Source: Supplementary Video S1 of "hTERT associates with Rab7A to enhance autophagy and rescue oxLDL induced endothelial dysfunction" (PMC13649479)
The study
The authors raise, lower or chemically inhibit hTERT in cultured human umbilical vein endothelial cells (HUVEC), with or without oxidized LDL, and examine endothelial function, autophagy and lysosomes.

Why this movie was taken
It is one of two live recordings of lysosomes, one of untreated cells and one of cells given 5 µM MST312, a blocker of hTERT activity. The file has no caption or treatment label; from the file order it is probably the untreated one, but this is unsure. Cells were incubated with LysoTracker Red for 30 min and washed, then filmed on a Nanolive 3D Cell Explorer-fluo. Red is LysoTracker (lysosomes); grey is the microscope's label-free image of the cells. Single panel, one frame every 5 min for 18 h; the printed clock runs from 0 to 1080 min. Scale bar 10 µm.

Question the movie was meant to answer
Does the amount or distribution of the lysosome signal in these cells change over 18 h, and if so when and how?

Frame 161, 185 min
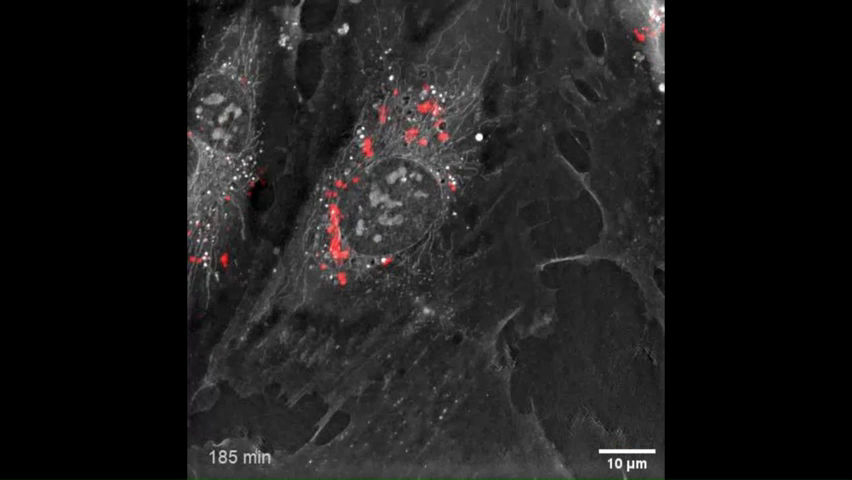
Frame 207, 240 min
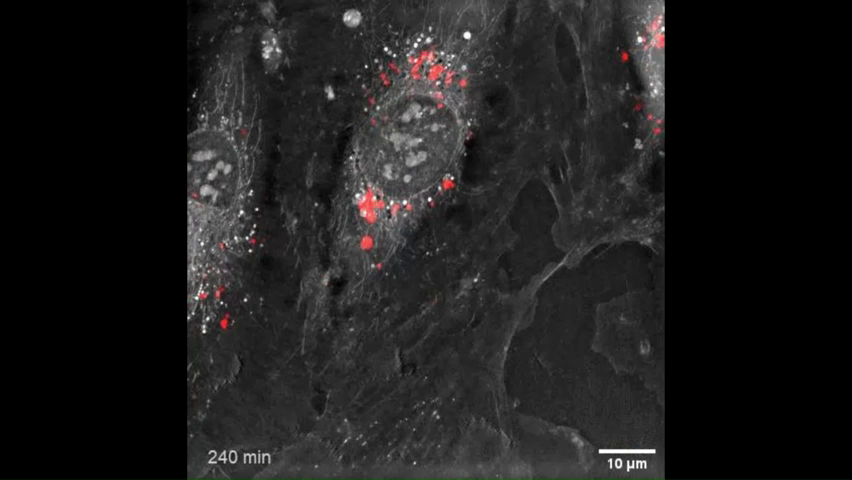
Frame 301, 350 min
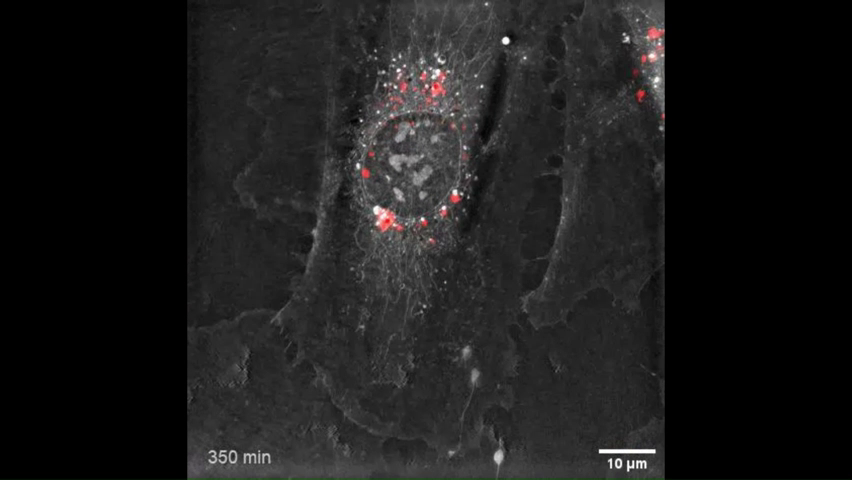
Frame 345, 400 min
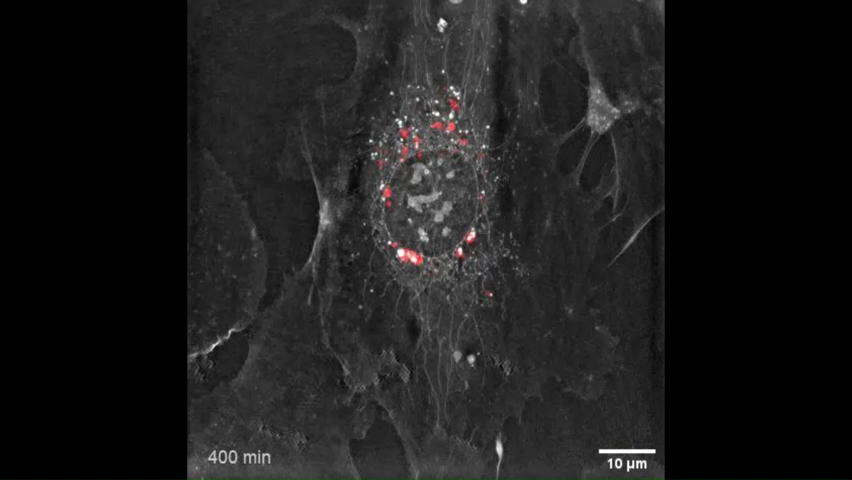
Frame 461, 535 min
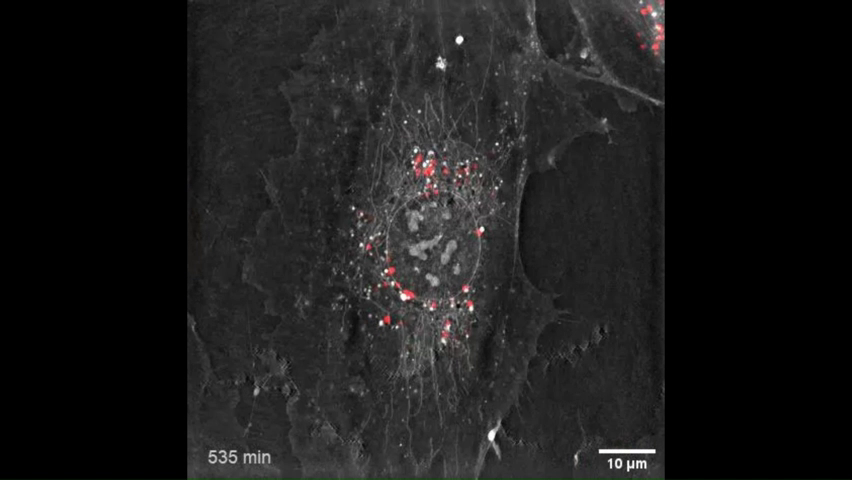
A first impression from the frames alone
The two rises are built differently: few large bodies early, many small puncta late. Frames: at 180-305 min the LysoTracker area sits mostly in a few large patches or bodies, including clusters several micrometres wide. From 830 min a similar or larger total area is spread over many small separate puncta in a frontal cloud. The notes treat both as increases in area. Inference: the first could be swelling, homotypic fusion or tight clustering; the second could be more detectable lysosomes, through new formation, fission/reformation or recovered acidity. Two different routes to a larger acidic pool in one cell would be a more specific result than one area curve.

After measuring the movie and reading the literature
Lysosome signal rises twice; later rise adds spots
In one filmed blood-vessel cell the acid-compartment dye brightened twice: the second time the number of visible spots about doubled, while the first time fewer, brighter patches dominated, but softer focus in the early frames may account for much of that early look, and the film cannot show what caused either rise.

What goes against the finding comes first. The early frames are softer in focus than the late ones, and the two ranges hardly overlap. Including focus in a regression removes most of the early excess of signal per body and more than half of the difference in number. Late frames that are blurred and brightened together come close to the early count and signal per body, although their bodies become too large, their total signal too high, and the blur needed exceeds what the grey image suggests. The contrast therefore cannot be read as purely biological, and it rests on 1 of 1 cell followed for 18 hours. The only other movie does not show it (0 of 1), and two neighbours cut by the frame edge do not show the full sequence.

What is seen is still specific. The central cell's LysoTracker signal reaches a low by about two hours, rises to a peak near 180-230 min, decays to a plateau, and rises again from about 820 min. The late rise is the firmer half: between two periods of equal focus the number of separable spots doubles, from 20.9 to 40.8, and about 70% of the rise by the last 50 min is number. In the early rise a few bright patches dominate: at matched total signal 27 of 28 early frames have fewer bodies than any of 29 late frames. Display clipping alone does not produce this.

The first reader's wording needs narrowing. Early 'large bodies' are mostly lobed clusters that break and regroup around the nucleus, plus one isolated round body of about 2.5 um. The size difference at half-maximum is only 1.2-1.3 times. Late puncta are separate until about 920 min and then crowd into a lacy sheet.

Cause is untested. Fusion, swelling, biogenesis, reformation, recovered acidity, movement into the sampled depth and dye redistribution all remain open; LysoTracker marks acidity, frames are 5 min apart, and there is no LAMP1 signal or z-stack. No large-to-small conversion was seen, and signal stays low for hours between the phases.

The source paper's text reports only mean intensity; its Fig. 4F,H and supplements were not available. The nearest opened paper is on autolysosome reformation over 8-12 h of starvation (PMC6697732). What remains new is small: one probably untreated HUVEC whose two signal rises look differently composed, a reason to plot spot number and focus beside mean intensity.

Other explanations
Main cause of the early-late difference (with the best explanation, summing to 100%):
1) Focus or axial position, with or without greater brightness, about 35%. For: regression and blur-plus-gain result; within the early phase focus correlates -0.60 with signal per body and +0.76 with count. Against: mimics have bodies too large and too much total signal, need about 2 px where grey focus needs 0.5-0.7; in the small focus-overlap set 23.3 vs 31.8 bodies and 7818 vs 5547 per body remain (11 and 10 frames).
2) True swelling or fusion early, about 15%. For: one isolated round body of about 2.3-2.6 um and compact pieces (solidity 0.81-0.87 vs 0.66-0.71). Against: multi-lobed pieces, number rose rather than fell during the rise, no fusion resolvable.
3) Display ceiling alone, about 5%. For: ceiling is real. Against: clipped late frames gain bodies.
For the late rise separately: new formation or reformation, movement into the sampled depth, recovered acidity and dye redistribution after washing cannot be ranked; no LAMP1, pH, z-stack or unilluminated control exists here.

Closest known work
Nearest: PMC6697732 (opened, passages), autophagic lysosome reformation in starved NRK cells: tubulation at 8 h, LAMP1 compartments back to normal size by 12 h. Same: large to small over hours. Differs: starvation, LAMP1/LC3 markers, tubules seen; here no marker, no tubules seen, and low signal for hours between phases. Left as new: only that one HUVEC, probably untreated, shows two LysoTracker rises of different make-up.
PMC7773396 (opened, passages): lysosomes depleted at 4 h, restored by 8 h of starvation in myoblasts; different stimulus and cells.
PMC8610251 (opened, passages): coalescence gives fewer, larger lysosomes at constant total volume, and imaging light/ROS prevents it; drug-induced, and here total signal rises.
PMC6771566 (opened, passages): BORC/AMPK/PIKfyve tune number and size.
PMC6972631 (opened, passages): review; number, size and position change continually.
PMC5369955 (opened, passages): sub-lethal H2O2 raises LysoTracker at 12-48 h through TFEB; oxidative treatment, population staining.

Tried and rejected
Fixed-threshold component sizes and autocorrelation width as sole measures: crowding makes late puncta the largest pieces. 'Hollow swollen lysosomes': several holes are clipped grey granules. Clipping alone and blur alone as full explanations: neither fits; blur plus gain comes near and is kept as a rival. Threshold scaling of the isolated round body could not separate swelling from a tight cluster or a bright clipped spot. Watershed sizes in Video2 after 160 min: haze counted as bodies, replaced by a spot filter. My first draft took the matched-signal gap at face value; the focus regression made me lower it.

